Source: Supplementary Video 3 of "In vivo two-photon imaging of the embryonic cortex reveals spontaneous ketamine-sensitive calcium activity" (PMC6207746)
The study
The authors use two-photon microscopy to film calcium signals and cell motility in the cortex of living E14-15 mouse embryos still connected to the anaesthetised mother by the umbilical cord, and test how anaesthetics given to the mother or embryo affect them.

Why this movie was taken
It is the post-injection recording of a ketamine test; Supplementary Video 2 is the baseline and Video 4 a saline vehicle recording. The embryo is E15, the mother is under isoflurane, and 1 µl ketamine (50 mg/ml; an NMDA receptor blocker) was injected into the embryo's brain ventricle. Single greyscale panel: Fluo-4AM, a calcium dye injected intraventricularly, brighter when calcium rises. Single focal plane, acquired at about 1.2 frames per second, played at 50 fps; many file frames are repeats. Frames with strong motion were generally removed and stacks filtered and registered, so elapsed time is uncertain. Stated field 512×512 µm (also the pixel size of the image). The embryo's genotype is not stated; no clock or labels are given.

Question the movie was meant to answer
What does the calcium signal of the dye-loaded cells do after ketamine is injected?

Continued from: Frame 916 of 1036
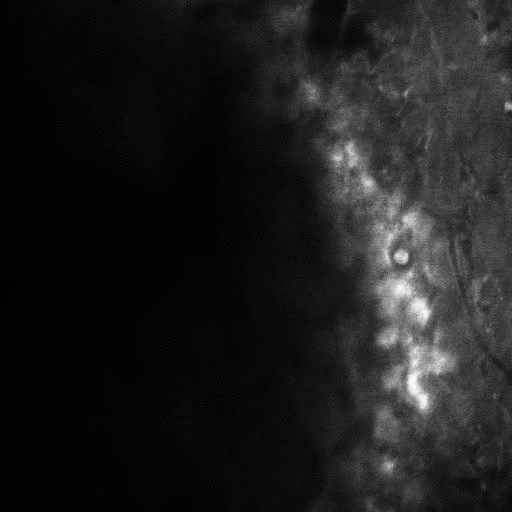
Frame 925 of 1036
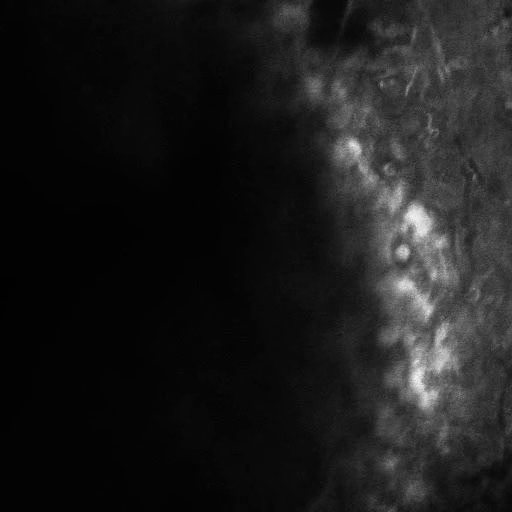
The cortex glides back toward the plane with the bright-walled vessels, in graded steps after only a slight initial shift, so depth again explains most of the Fluo-4 change. The cell above the rimmed one grows and brightens step by step, while the large round lower cell narrows into the curved chain. The lower capillary channel vanishes as its branched neighbour shrinks, and vessel walls and fine strands sharpen elsewhere. The patches higher in the band merge, and the second dark-rimmed cell returns gradually nearby.

The small bright body at the field's edge fades during the same return, which makes a structure passing out of focus likelier than a calcium transient there.

The rimmed cell stays visible but becomes slightly smaller and dimmer as the space above it narrows, repeating its behaviour on the last return. That suits a cell cut nearer its edge, although a modest calcium fall cannot be excluded. No wave or independent flash appears, so ketamine's contribution remains unresolved.

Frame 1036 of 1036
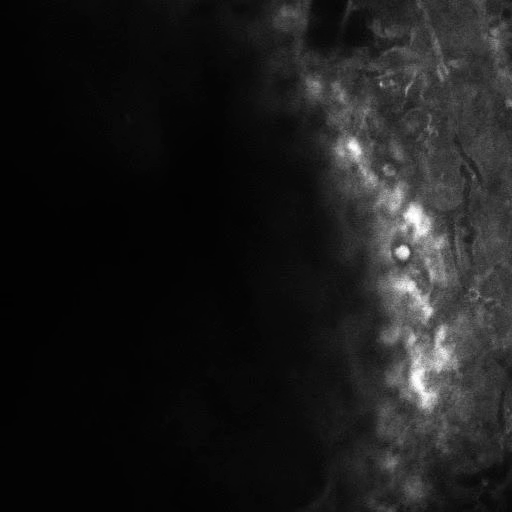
The cortex makes one more large excursion toward the long-channel plane, midway, with smaller swings before and after, and the Fluo-4 pattern again goes with it. As the lower capillary channel lengthens and its branched neighbour opens, the cell above the rimmed one shrinks. It then regrows as the neighbour closes back to a star-shaped ring. After further small swings it ends about as large as it began, with dark capillary segments and upper vessel walls sharp, so the tissue rests close to the bright-walled plane.

The rimmed cell brightens gradually through the interval, by about a fifth, without a matching change in size and through swings in both directions. Rocking alone does not explain that climb. It could be a slow calcium rise or a creeping change in where the cell is cut, and it only restores a brightness the cell had early on. Its persistence through the recording still suits a rounded, heavily loaded or calcium-overloaded cell.

The curved chain keeps its form, with no independent flash or spreading wave. Across the recording, the band shows no convincing calcium transient after ketamine; the two rises that stand apart from depth came from cells along vessels. Baseline and saline recordings, under the same isoflurane, show many more local rises, so the quiet fits NMDA receptor block better than isoflurane alone. Different fields and planes keep this short of proof.

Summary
Embryos loaded this way carry Fluo-4 mainly in young cortical-plate neurons (PMC4701926), where NMDA receptors admit calcium and support radial migration (PMC4311642). Ketamine plugs the open NMDA receptor pore.

Here, a band of loaded cells kept a largely fixed pattern of bright and dim bodies. Most brightness changes came from the cortex moving through the focal plane. It rocked from about frame 33 to the end, some thirty swings of varying depth, over a slow creep of about 15 µm along the band. The extremes were a plane with a long capillary-like channel (frames 247, 304, 424, 520, about 711, 841, 877, 916) and one with bright-walled vessels (262, 313, 853, about 903). Cells and vessels changed together and looked nearly the same at each return. The last frame lies near the bright-walled plane. Two cells along vessels rose and fell independently of this movement: one about frames 465–565, and a spindle beside the capillary about 811–869. Elapsed times are uncertain.

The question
After ketamine, the dye-loaded band shows persistent, uneven Fluo-4 signal without a convincing transient, synchronous flash or wave. Once movement is accounted for, rises of 40% or more lasting some 16 file frames should mostly have been detectable; weak rises, near 25%, would mostly be missed. The authors' caption calls this a shut-down of calcium activity.

The other recordings support that. In the baseline (Video 2) about ten cells show local rises, some repeatedly, and after saline (Video 4) local rises are far more numerous. All were made under maternal isoflurane, so isoflurane alone does not explain the quiet. The fields, planes and dye loading differ between recordings, and this is one test, so NMDA receptor block is the favoured cause but is not proven. Persistent brightness could still be heavy loading or stressed cells.

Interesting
The spindle beside the capillary is the clearest event. It brightened in place to nearly 70% above its local level by frame 827, began fading before the next slip, and was back to its earlier level by about 869, though the same planes had been visited many times without it. Its outline, about 40 µm long, suggests an endothelial cell or pericyte. Together with the slower vessel-wall cell, it suggests that vascular calcium signals can continue when the band is quiet. Confidence in a calcium event is moderate to high for the spindle and lower for the other; cell type is a guess. A calcium-insensitive second dye, vessel tracer and pericyte or endothelial reporter would test it.

Rounded cells sit inside dye-poor rims: one stays visible throughout, brightening slowly near the end, and a second, dimmer one recurs (frames 262, 853, 1036). They may be detaching, dying or calcium-overloaded cells. The rims are clear; the cause is a guess. Depth stacks with a death marker, or staining for cleaved caspase-3, would test it.

The cortex repeatedly returns to similar depths, usually every 20–60 file frames. Uterine tone, breathing or embryo movement could push it elastically. The recurrence is well supported, the source is not. Fast volumetric imaging with recordings of maternal breathing and uterine pressure would identify it.

